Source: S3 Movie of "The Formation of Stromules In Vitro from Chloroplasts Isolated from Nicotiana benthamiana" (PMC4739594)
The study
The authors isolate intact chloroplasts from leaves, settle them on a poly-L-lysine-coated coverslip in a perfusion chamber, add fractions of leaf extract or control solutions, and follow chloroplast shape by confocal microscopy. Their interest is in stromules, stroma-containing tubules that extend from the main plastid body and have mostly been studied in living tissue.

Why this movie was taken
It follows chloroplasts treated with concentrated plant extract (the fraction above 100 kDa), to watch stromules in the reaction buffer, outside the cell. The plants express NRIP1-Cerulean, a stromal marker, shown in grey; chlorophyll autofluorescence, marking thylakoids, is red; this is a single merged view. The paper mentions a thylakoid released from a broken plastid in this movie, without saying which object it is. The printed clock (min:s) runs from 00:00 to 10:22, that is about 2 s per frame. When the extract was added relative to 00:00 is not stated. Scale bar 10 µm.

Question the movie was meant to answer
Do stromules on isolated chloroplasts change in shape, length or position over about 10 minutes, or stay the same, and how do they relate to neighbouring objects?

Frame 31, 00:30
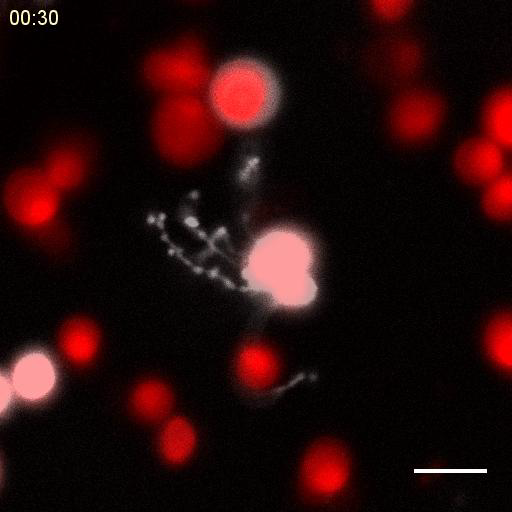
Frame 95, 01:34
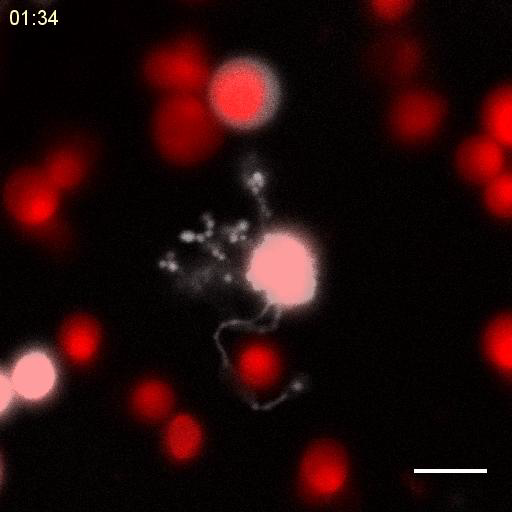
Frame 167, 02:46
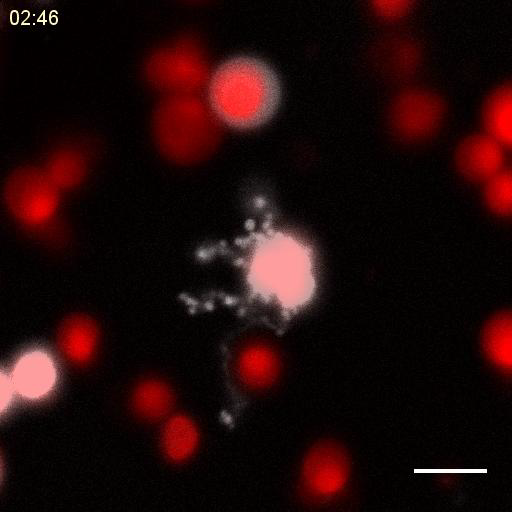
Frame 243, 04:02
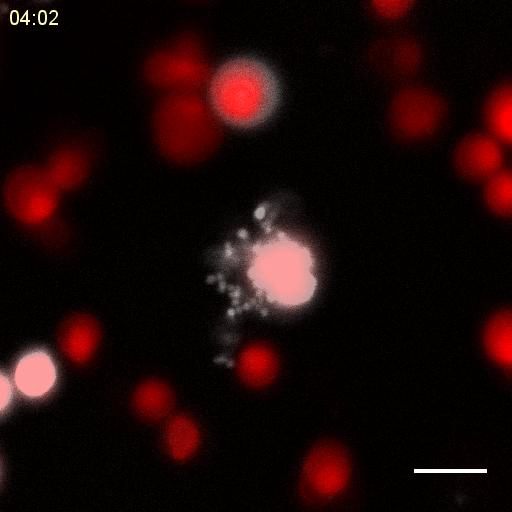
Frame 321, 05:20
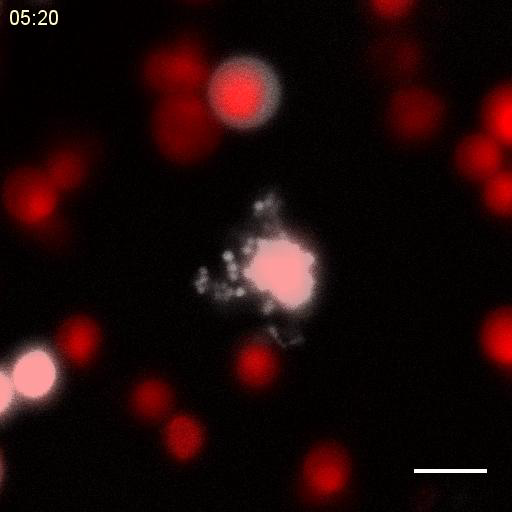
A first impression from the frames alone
Beading appears to advance from tip to base along a single stromule. Seen: at 01:28–01:34 the shaft is smooth and only the far end carries beads. At 01:46–02:04 beads lie along the distal curve. At 03:16 the distal half is beaded while the part near the body is still thin and smooth. By 03:32–04:26 the whole visible path is beaded. This would be a front crossing one tubule in about 3 min, while the side tubules were already beaded by 00:30. Known: in membrane tubes, pearling can start at one point and spread. Inference: a start at the tip would suggest the trigger acts first at the free end, for example by insertion or adsorption from the medium, wall loss at the tip, or lower stromal pressure there. Tension imposed from the plastid body would more naturally start at the root. Parts of the shaft leave focus, so the front is not continuously documented.

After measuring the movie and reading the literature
Beads strongest at one tubule's outer end
On the one chloroplast tubule that could be followed, beads were deepest in the outer half in the two frames where nearly all of it was in focus, and later reached the plastid body while the tubule shortened, but a steady tip-to-base wave was not shown.

First, what could not be shown. A continuous record of beading along the tubule is not possible, because the shaft repeatedly leaves focus. Only one tubule could be traced, and none of the five other movies can test the order. Strong peaks also occur near the root: 14 of 21 traced frames between f97 and f141 have one 4-10 µm from the body, as do 3 of 3 at f75-f87. A clean front with bare shaft behind it is therefore not supported.

Stromules are stroma-filled tubes drawn out from plastids. Here one long stromule loops from an isolated chloroplast around a small red body and ends free in the buffer. By eye, its outer 4-6 µm carries no beads in the first half minute, gains a tip bead at about 00:30 and four or five beads by 00:46. That is a minute earlier than the first reader stated. The contrast measure agrees only in part, since one unbeaded frame scores as high as beaded ones.

The best evidence is two frames, 99 and 101, in which nearly the whole 26 µm is in focus. In both, the outer beads are deeper than most inner ripples: in f99, 0.49-0.61 against 0.03-0.30 between 6.4 and 10.8 µm, with inner widths no larger. Defocus does not explain that. But f99 also has a peak of 0.48 at 4.9 µm, and f101 overlaps if the deeper side of each dip is used. This is a gradient, not a sharp boundary.

For the next 45 s the inner edge of the outer beads makes no net progress. The outer beads then crowd together, and between f191 and f205 a bend that looked smooth becomes beaded. By f267 beads lie within 1-4 µm of the body. Meanwhile the traced length falls from about 27 to 11 µm. Part of the apparent advance may be retraction, and no fixed mark on the tubule separates the two.

The likeliest reading is ordinary pearling of a slack, retracting tube. That mechanism is inferred and untested. A trigger acting first at the tip is not needed, and neighbouring tubules have basal and mid-shaft beads from the first seconds. Light damage and osmotic change remain open.

The source paper shows nodules in this same field and describes retraction and low tension, but gives no order of beading. Another opened paper describes stromule dilations anywhere along the length. Front propagation in pearling vesicle tubes is a known topic, seen here only as a cited title. What remains new is one graded example. Fast 3D imaging of many tubules with an envelope marker would decide it.

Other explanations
1. Trigger at the tip (the reader's inference), about 0.07. For: first bead is at the tip. Against: the whole shaft is in the same medium, the edge makes no net advance for about 45 s, and other tubules have basal and mid-shaft beads at once.
2. Retraction carries an already beaded distal segment inward with little new beading, about 0.15. For: length falls by half or more. Against: the bend looks smooth at f191 and beaded at f197-f205, though retraction may have moved different membrane into that bend; no fixed mark on the tubule rules this out.
3. Beads arise at scattered positions, about 0.18. For: proximal peaks in 14 of 21 frames, other tubules, and published dilations anywhere along stromules. Against: the f99 and f101 gradient and about 1.7-fold pooled distal excess.
4. Defocus hides proximal beads: below 0.05 at f99 and f101, where widths match; open elsewhere, above all f143-f189.
5. Repeated 458 nm scanning or osmotic change as a cause, about 0.15, overlapping the others. A ring-stroma plastid's mean falls from 38.2 to 21.9 near f267; no dose control.

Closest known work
Nearest opened: PMC4739594, same movie; nodules and retraction reported, not their order.
PMC5995270 (opened in passages): in living plants dilations form anywhere along a stromule, with slight beading in a time-lapse; no tip-to-base order in the passages read.
PMC13627768 (opened in passages): mitochondrial pearling review; its reference list contains Goldstein et al. 1996, 'Front propagation in the pearling instability of tubular vesicles', which I saw only as a title.
PMC11706780 and PMC11900186 (abstracts only): axon pearling set by membrane mechanics; tension-driven bulging at tubule junctions.
What is left as new: one isolated stromule in which bead depth is greater toward the free end and beads reach the body later.

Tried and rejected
Low-prominence bead finding marked ripples and noise along the whole shaft and gave no usable edge; a two-sided depth threshold replaced it, chosen after seeing the images. Zone contrast was too often out of focus for a kymograph and did not cleanly separate beaded from unbeaded frames: proximal values reach 0.26 (f109, f113) and 0.31 (f119). No front speed is claimed; an earlier draft's 0.5 µm/s is withdrawn, because it mixes retraction with new beading and rests on four frames. The earlier statement of no overlap in f99 left out the 0.48 peak at 4.9 µm and is narrowed.

